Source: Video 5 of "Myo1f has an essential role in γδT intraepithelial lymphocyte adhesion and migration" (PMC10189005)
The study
The authors take γδ T intraepithelial lymphocytes from the small intestine of wild-type mice and mice lacking the class I myosin Myo1f, and test the role of this motor protein in adhesion and migration. CCR9 is the receptor for the chemokine CCL25.

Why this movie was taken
It is an antibody-blocking condition in the CCL25 migration assay. Wild-type cells were incubated with anti-CCR9 antibody (clone 9B1) for 1 h at 37 ºC, then seeded for 30 min in a collagen IV-coated chemotaxis chamber. Non-adhered cells were removed, medium was added, and CCL25 (100 ng/ml) was put in the left side plug just before imaging. Single panel, greyscale transmitted light, no fluorescent marker. One frame every 30 s for 30 min (61 frames). No scale bar or printed clock. Companion movies show untreated wild-type and Myo1f-/- cells with CCL25, and both genotypes without it.

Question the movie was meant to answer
How do wild-type cells treated with anti-CCR9 antibody move when CCL25 is supplied from one side?

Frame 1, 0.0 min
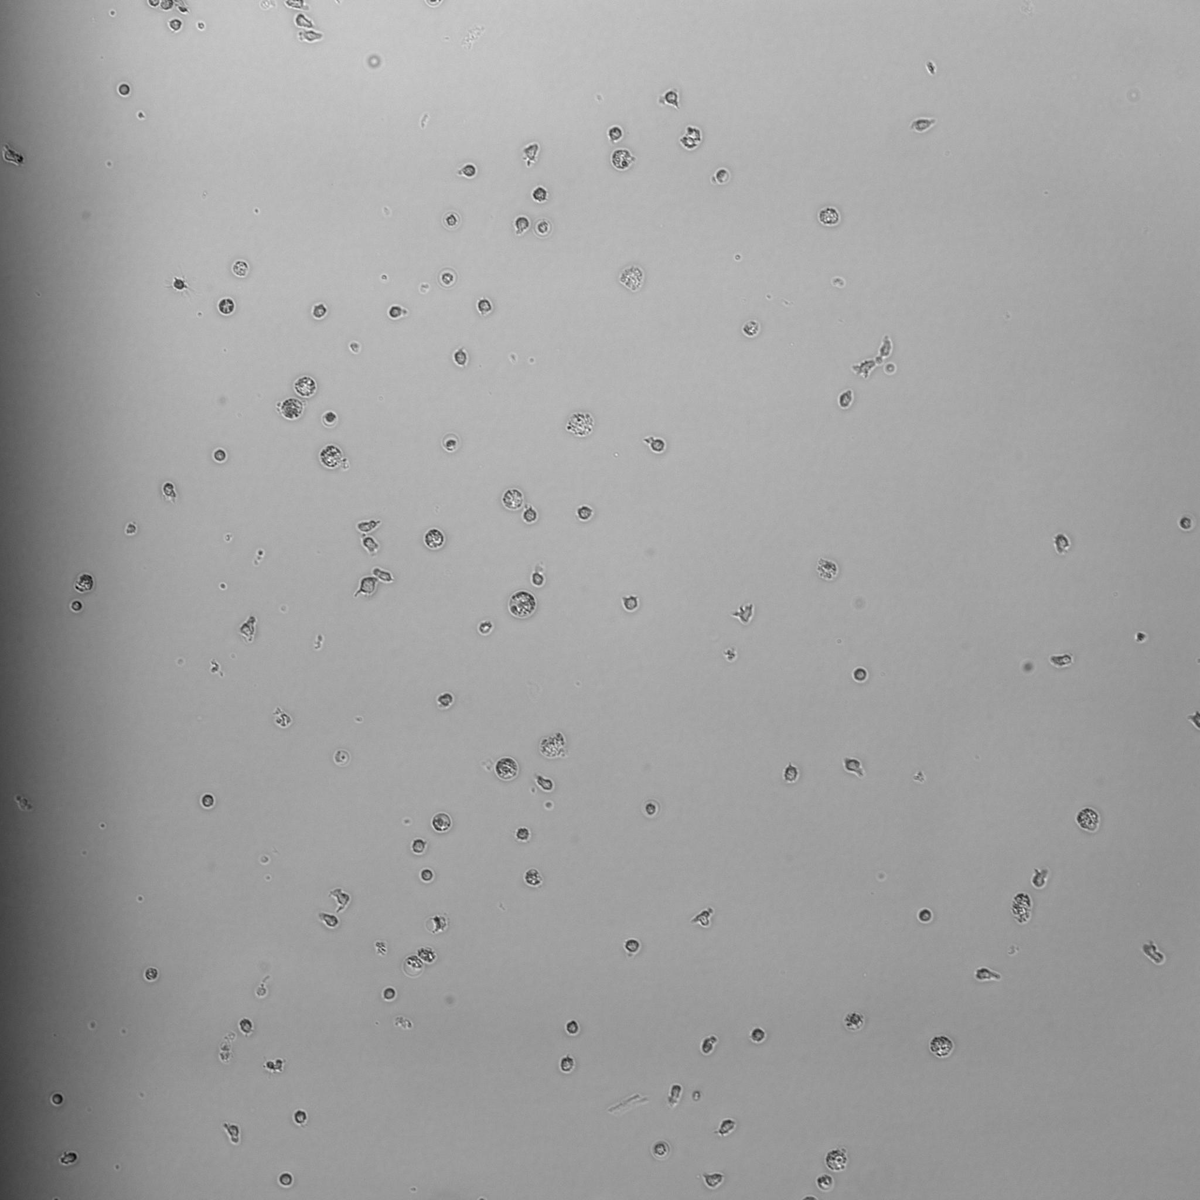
These are γδ T intraepithelial lymphocytes, which normally patrol between the enterocytes of the small intestine and the collagen IV-containing basement membrane beneath them. In other work, CCL25 from the epithelium binds CCR9, a Gi-coupled receptor, whose signalling activates integrins and polarises actin: the cell pushes out a protrusive front while myosin II contracts the rear into a uropod. Myo1f, which links actin to membrane, is present in these wild-type cells. Here the antibody should occupy CCR9, so the test is whether cells still crawl, and whether they still head for the CCL25 side. Motility itself could persist through collagen-binding integrins or other receptors, so loss of direction and loss of movement are separate outcomes.

At the start the cells that survived washing are sparse and mostly single, so most can move without touching neighbours. Their states are mixed: many are small, round and compact, probably resting or weakly attached, while others are already elongated or pear-shaped with a tapered end, and one bears fine spikes like filopodia or retraction fibres. Some cells have therefore polarised on collagen IV despite the antibody. The larger, coarsely granular round cells are probably dying cells or epithelial carry-over. The long axes share no obvious orientation, but one frame cannot reveal migration or its direction.

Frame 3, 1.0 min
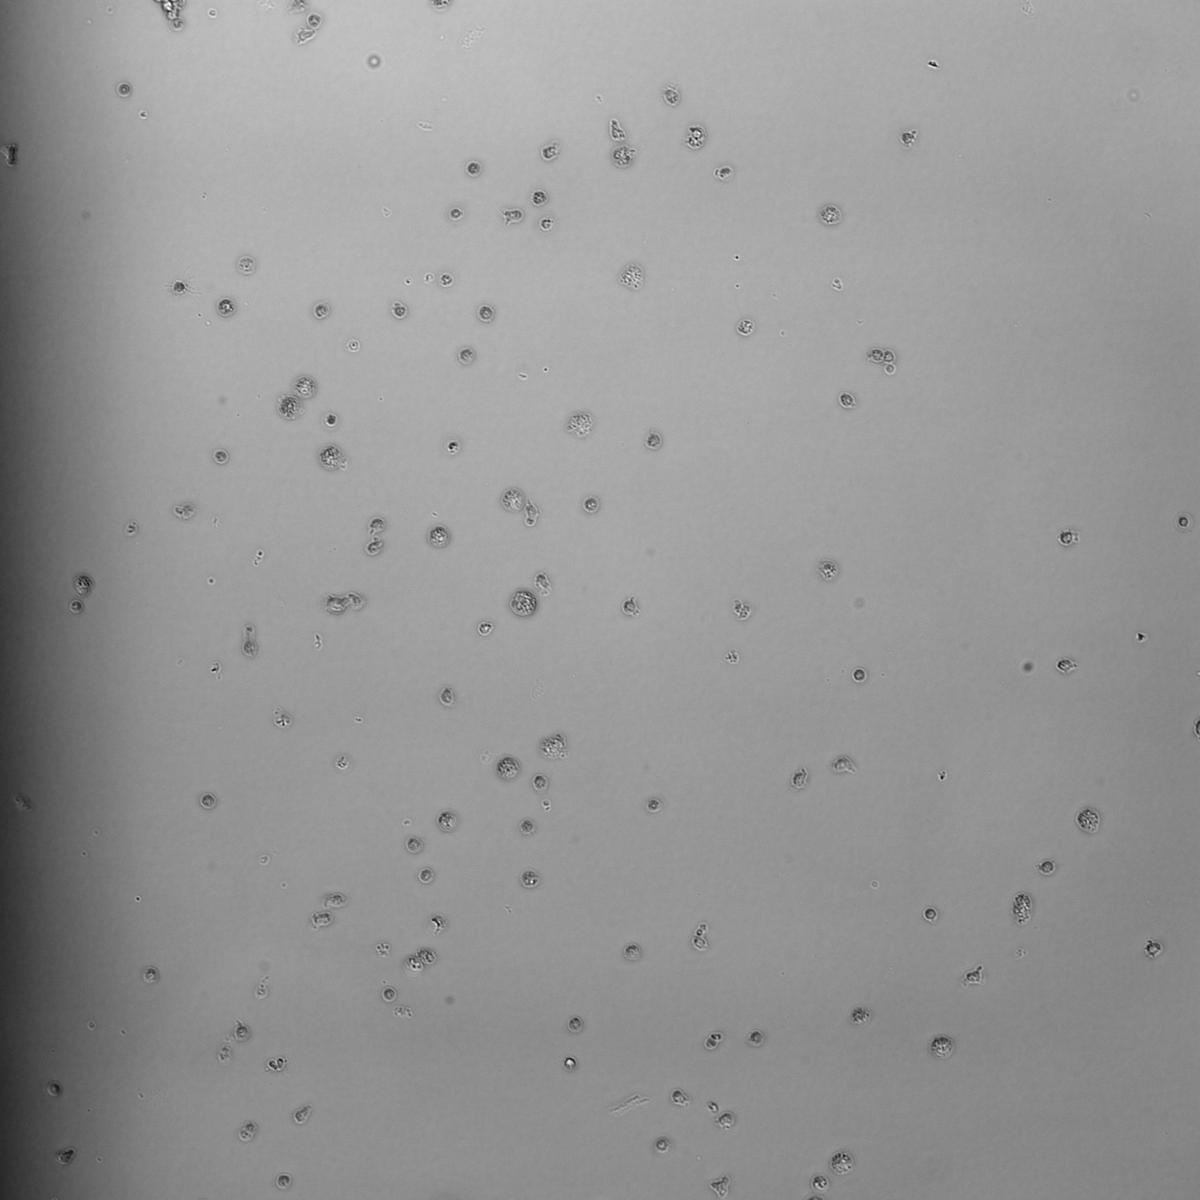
Motility persists despite the antibody: a subset of lymphocytes is already crawling, so their actomyosin machinery is running on collagen IV. The fastest is the lead cell of a close pair left of centre, which travels nearly two body widths in a minute toward the CCL25 side while its partner follows behind. Another cell elongates, then carries its body forward with a thin neck and small knob trailing, consistent with a contracted rear and uropod. Most of the round cells, and the large granular ones, barely move, so flow or stage drift cannot explain the travel.

Direction is mixed: some movers head away from CCL25 and others sideways. This could mean blocked sensing, but a gradient may not yet have formed, and one minute is too short to separate these. Integrins or residual chemokine signalling may sustain the crawling. Several cells look rounder and hazier now, but a focus shift affects the whole field, so this is not evidence of retraction.

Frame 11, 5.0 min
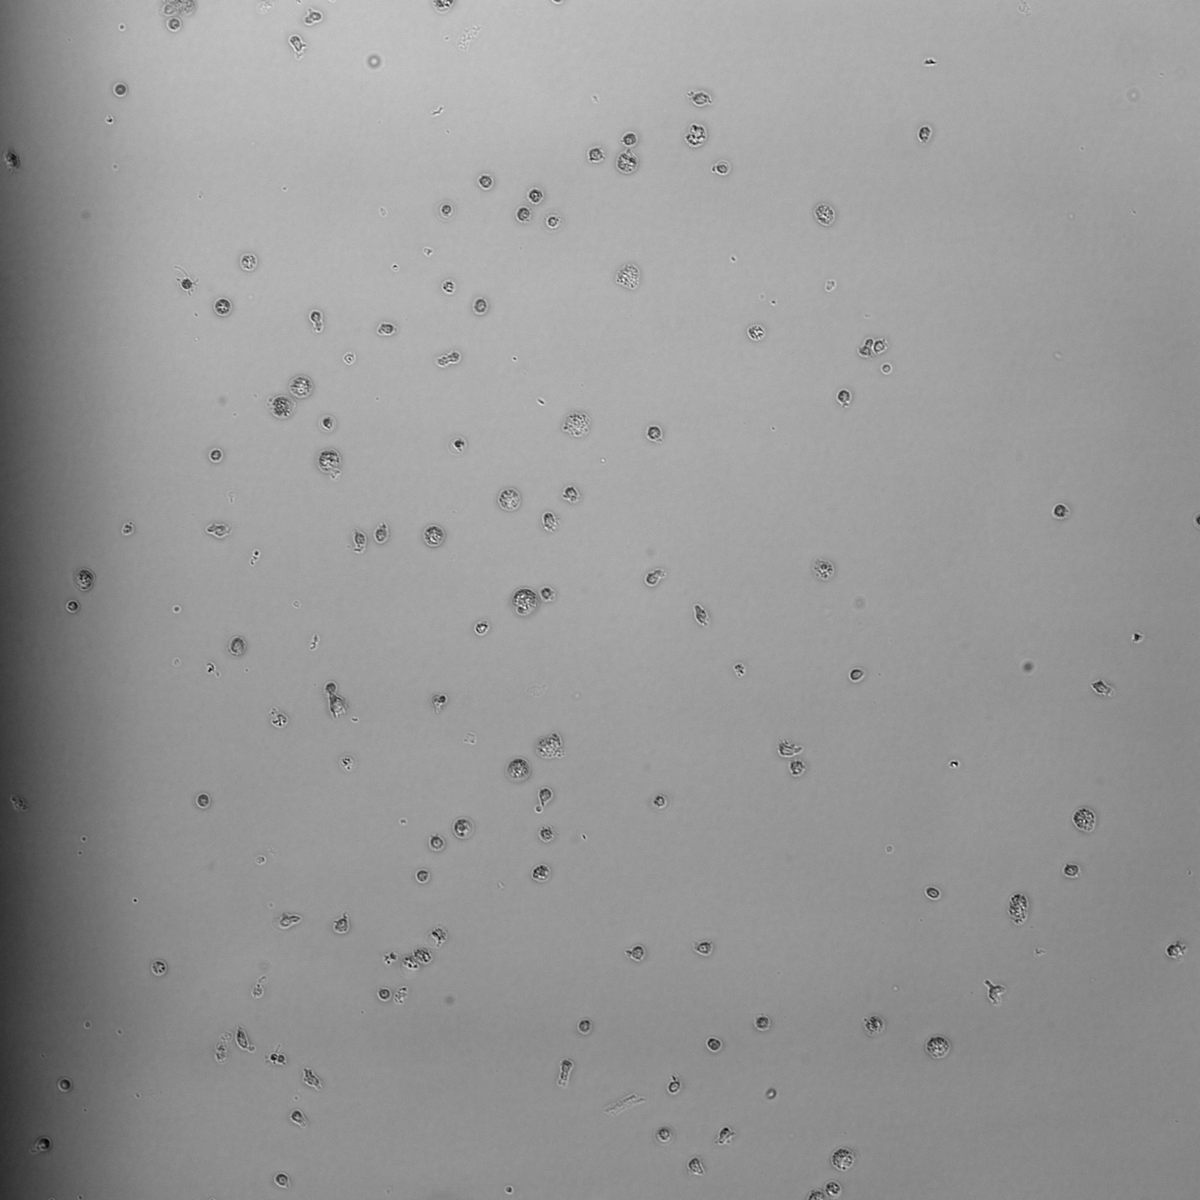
The lymphocytes remain motile, but the polarised movers behave more like a wandering population than one steering toward CCL25. The fast pair left of centre has turned off its earlier course and now travels four to five body widths along a path roughly perpendicular to the CCL25 axis. The larger member spreads a ruffled front and leads, while the smaller one stays attached behind it, so it is probably towed.

Elsewhere a cell passes its neighbour toward the CCL25 side, while others, including one near the left edge and two in the upper part of the field, shift away from it. Some cells repolarise without getting far: one withdraws its trailing neck, rounds up, stretches again and rounds, as if each new actin-rich front fails to persist.

Measured against bodies that hold fast to the collagen, shifts of more than half a body width away from CCL25 outnumber those toward it, 32 to 13. Several granular cells that never polarise creep the same way by up to about a body width, so some of this is probably passive, and only cells with a front and tail can be called crawlers. Their mixed headings fit impaired CCR9 sensing, but in this chamber type the gradient is still shallow after an hour (PMC3118187), and untreated cells are needed for comparison.

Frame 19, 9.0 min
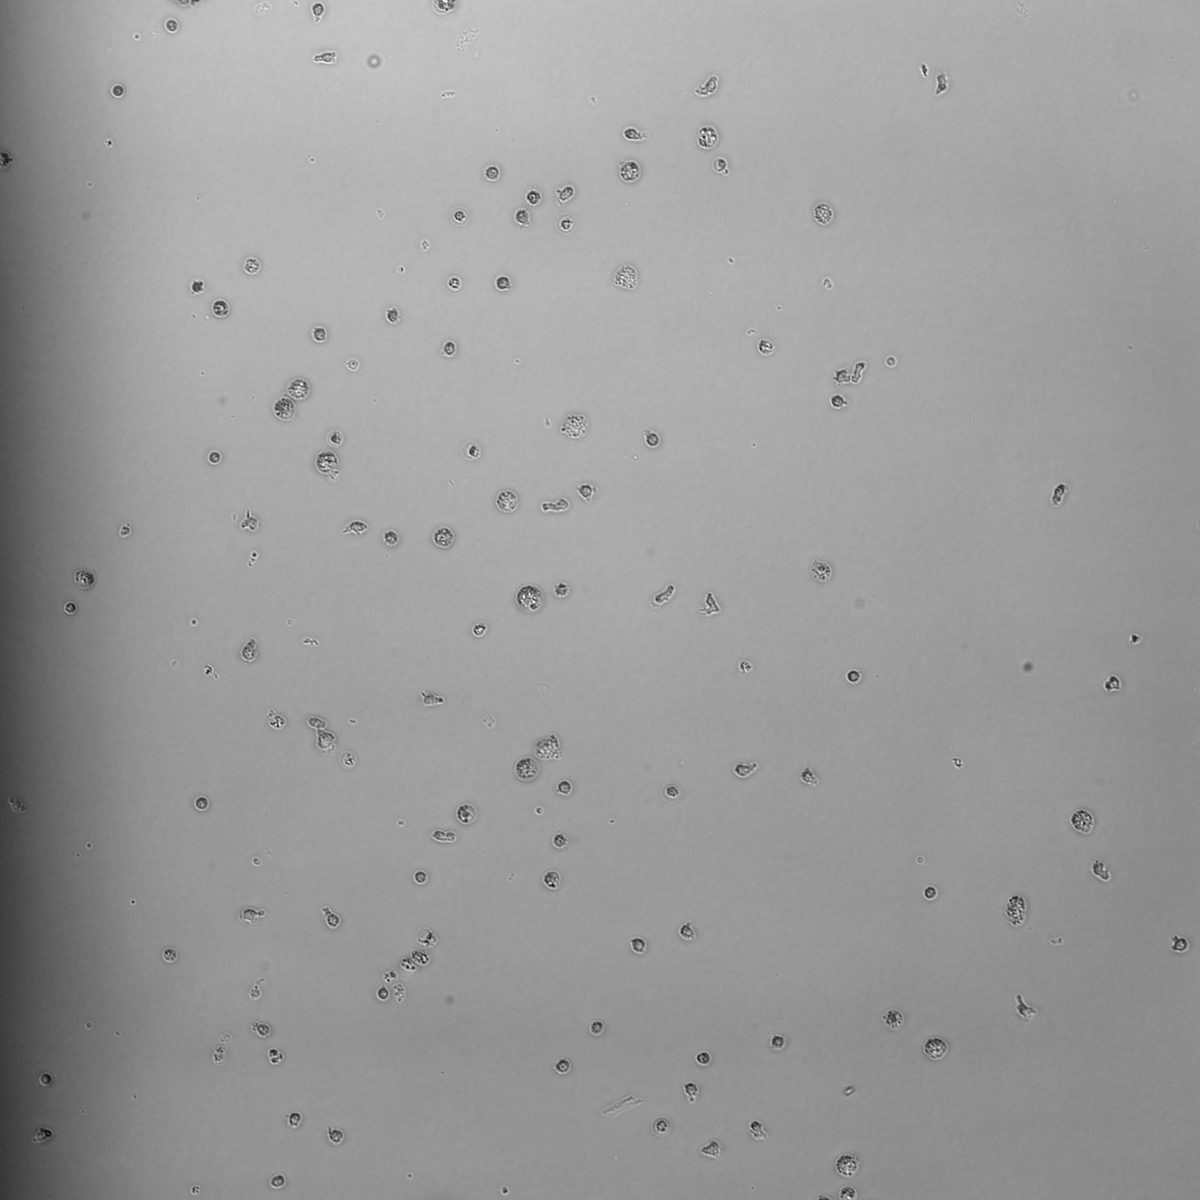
Two kinds of movement now overlap: polarised lymphocytes crawl without a shared heading, while loosely held bodies shift slowly and together away from CCL25. Relative to firmly attached bodies, about 40 of 98 shift more than half a body width away in these 4 min and only six toward the source. The fastest is a small disc-like body, lower in the field, that tumbles without forming a front yet travels about four body widths. It acts like a tracer, so weak fluid movement is probably carrying what collagen IV does not hold.

True crawlers do not follow it. Two neighbours right of centre, which should sense nearly the same CCL25 concentration, separate steadily: one crawls about two body widths toward the source while the other edges away. The stretched cell left of centre advances away from it, and one near the top right travels across the axis. This divergence points to internally set polarity, probably because CCR9 input is weak or blocked, though the gradient may still be shallow.

The fast pair has slowed to about two body widths in four minutes. Its larger member keeps spreading the fan while the smaller stays compact and changes its side of contact, so leading and towing remains the best reading.

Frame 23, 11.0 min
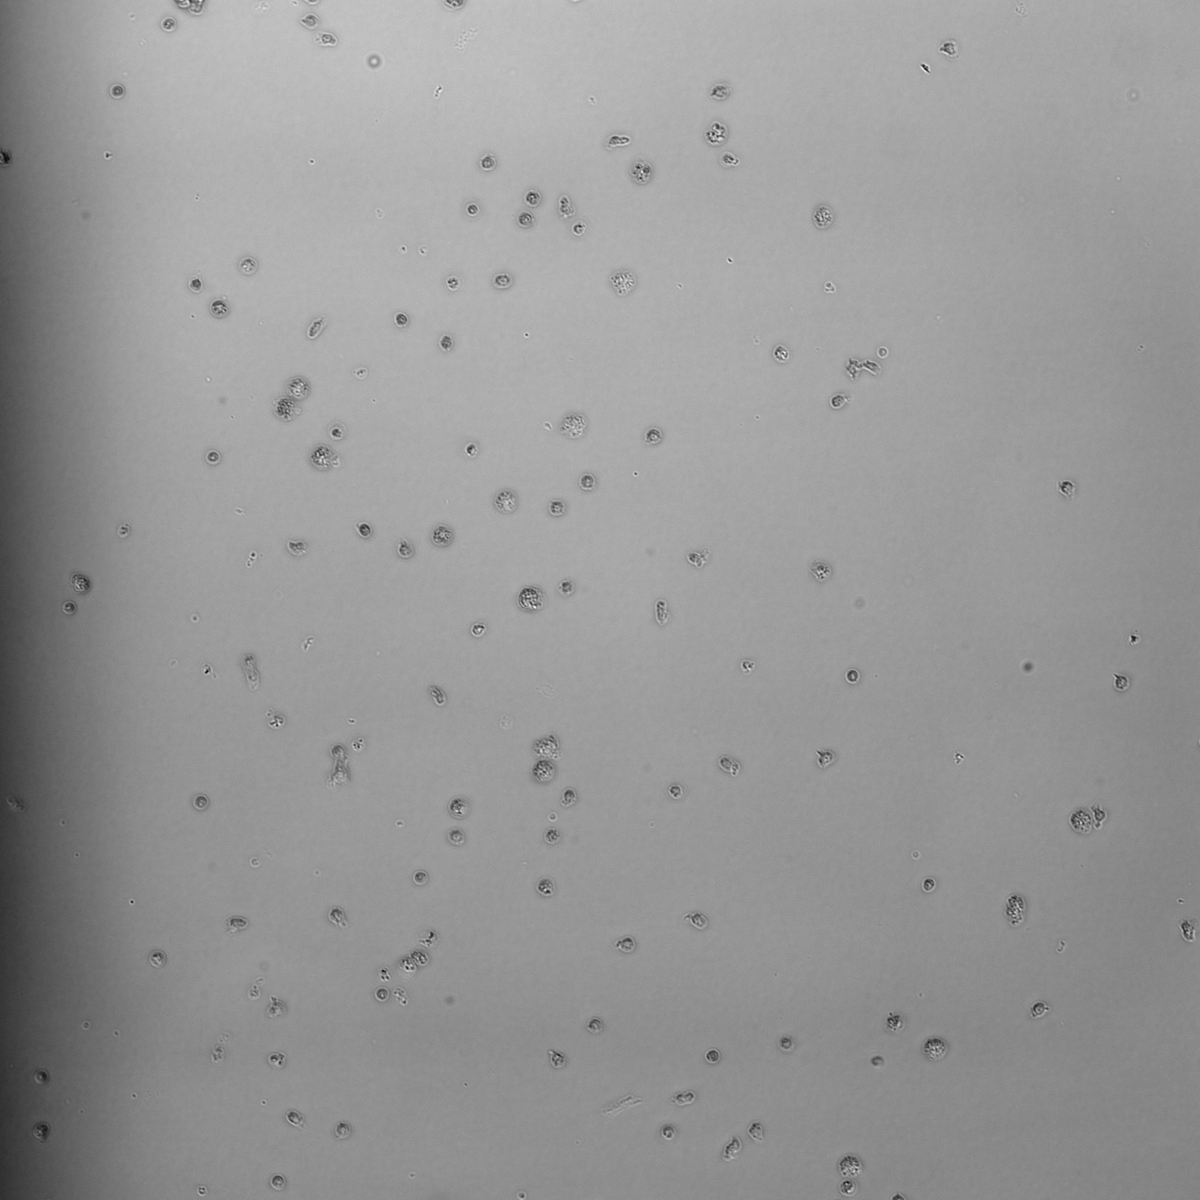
The lymphocytes keep switching between polarised crawling and rounding up, so the compact cells are not all permanently immotile. A round cell in the upper left stretches out almost in place, whereas a long, narrow cell at lower right shortens into a compact body after edging away from CCL25. Internal actin-myosin dynamics probably drive this switching, since neighbours do it independently.

Headings stay unstable. Of the two diverging neighbours right of centre, the one that had approached the source now barely advances and reorients across the axis, while its partner turns and crawls a little over one body width sideways. The cell that approached CCL25 therefore did not persist, which fits weak directional input through blocked CCR9. Elsewhere, one polarised cell steadily travels more than two body widths away from the source, and another crosses the axis until it meets a large granular cell.

The touching pair speeds up, covering nearly two body widths in these 2 min, mainly across the axis. Its larger member spreads into lobes and then draws out one front, with a stretched link to its compact partner, so the larger cell probably tows the smaller.

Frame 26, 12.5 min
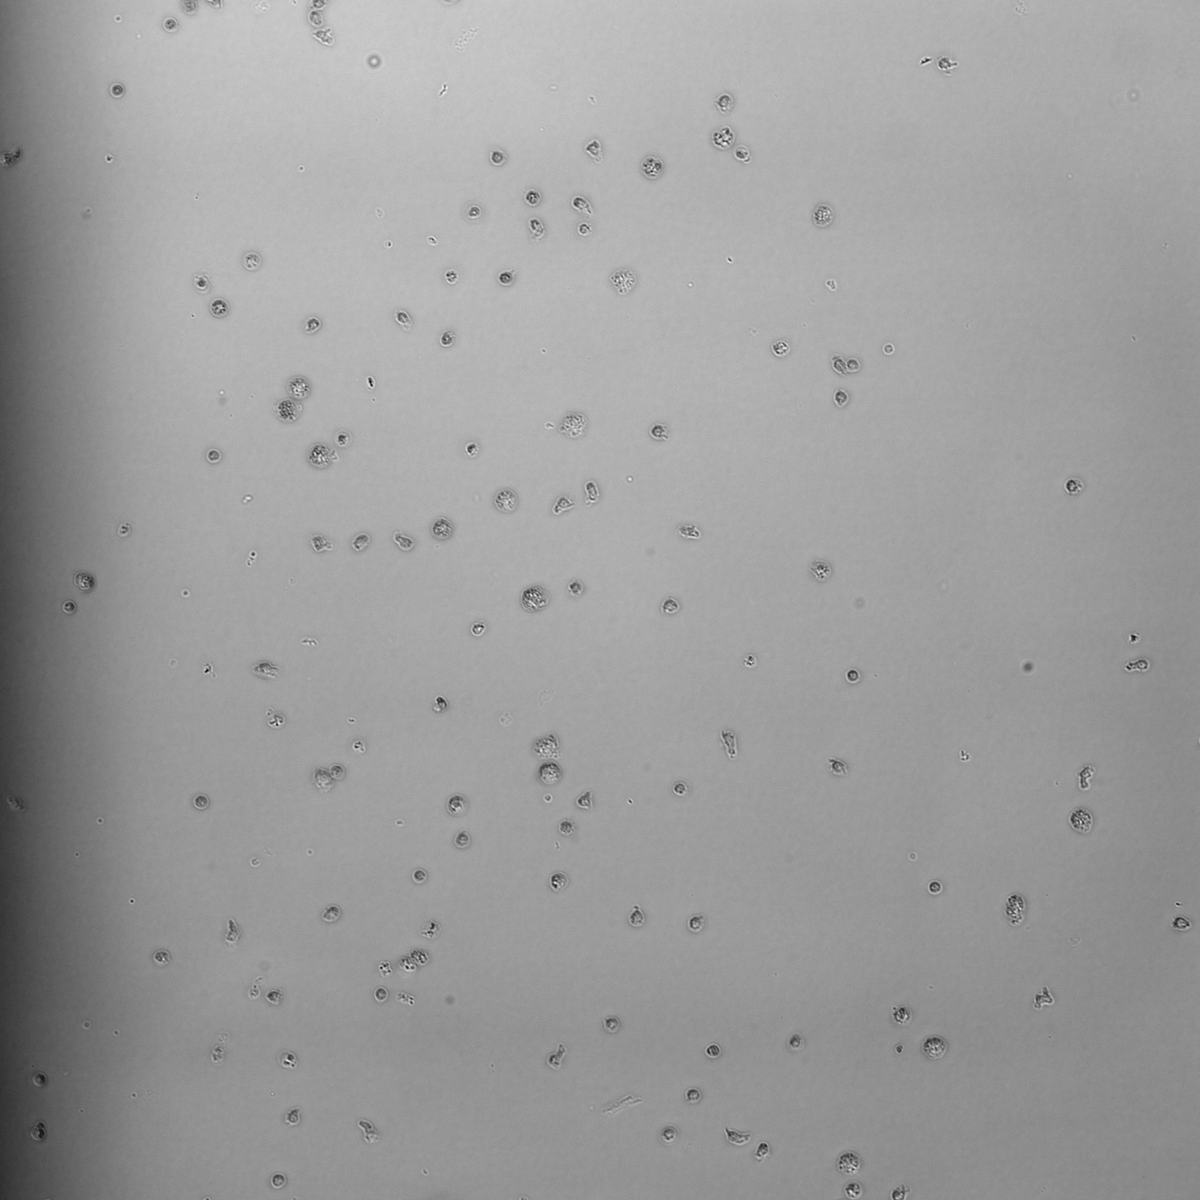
The lymphocytes are still crawling by short, repeated cycles of polarisation, and individual cells swing their axis through large angles without turning toward CCL25. A long cell in the left part of the field rotates its axis by about 90° with little travel, probably because a new actin-rich front wins over the old one. Below the centre left, a round cell pushes out a process and pulls it in within about a minute, while an elongated cell further up rounds and its neighbour stretches.

Net moves stay mixed: a cell near the top goes about one body width toward the source, others move away or across the axis. At far right, the cell touching a large granular cell stretches, detaches and crawls off, so that contact was brief. The fast pair shortens again, still touching, with little progress.

Several rounded cells, including a granular one, edge away from the source by less than a body width. Weak attachment or slow fluid drift could explain this, so I would not call it repulsion.

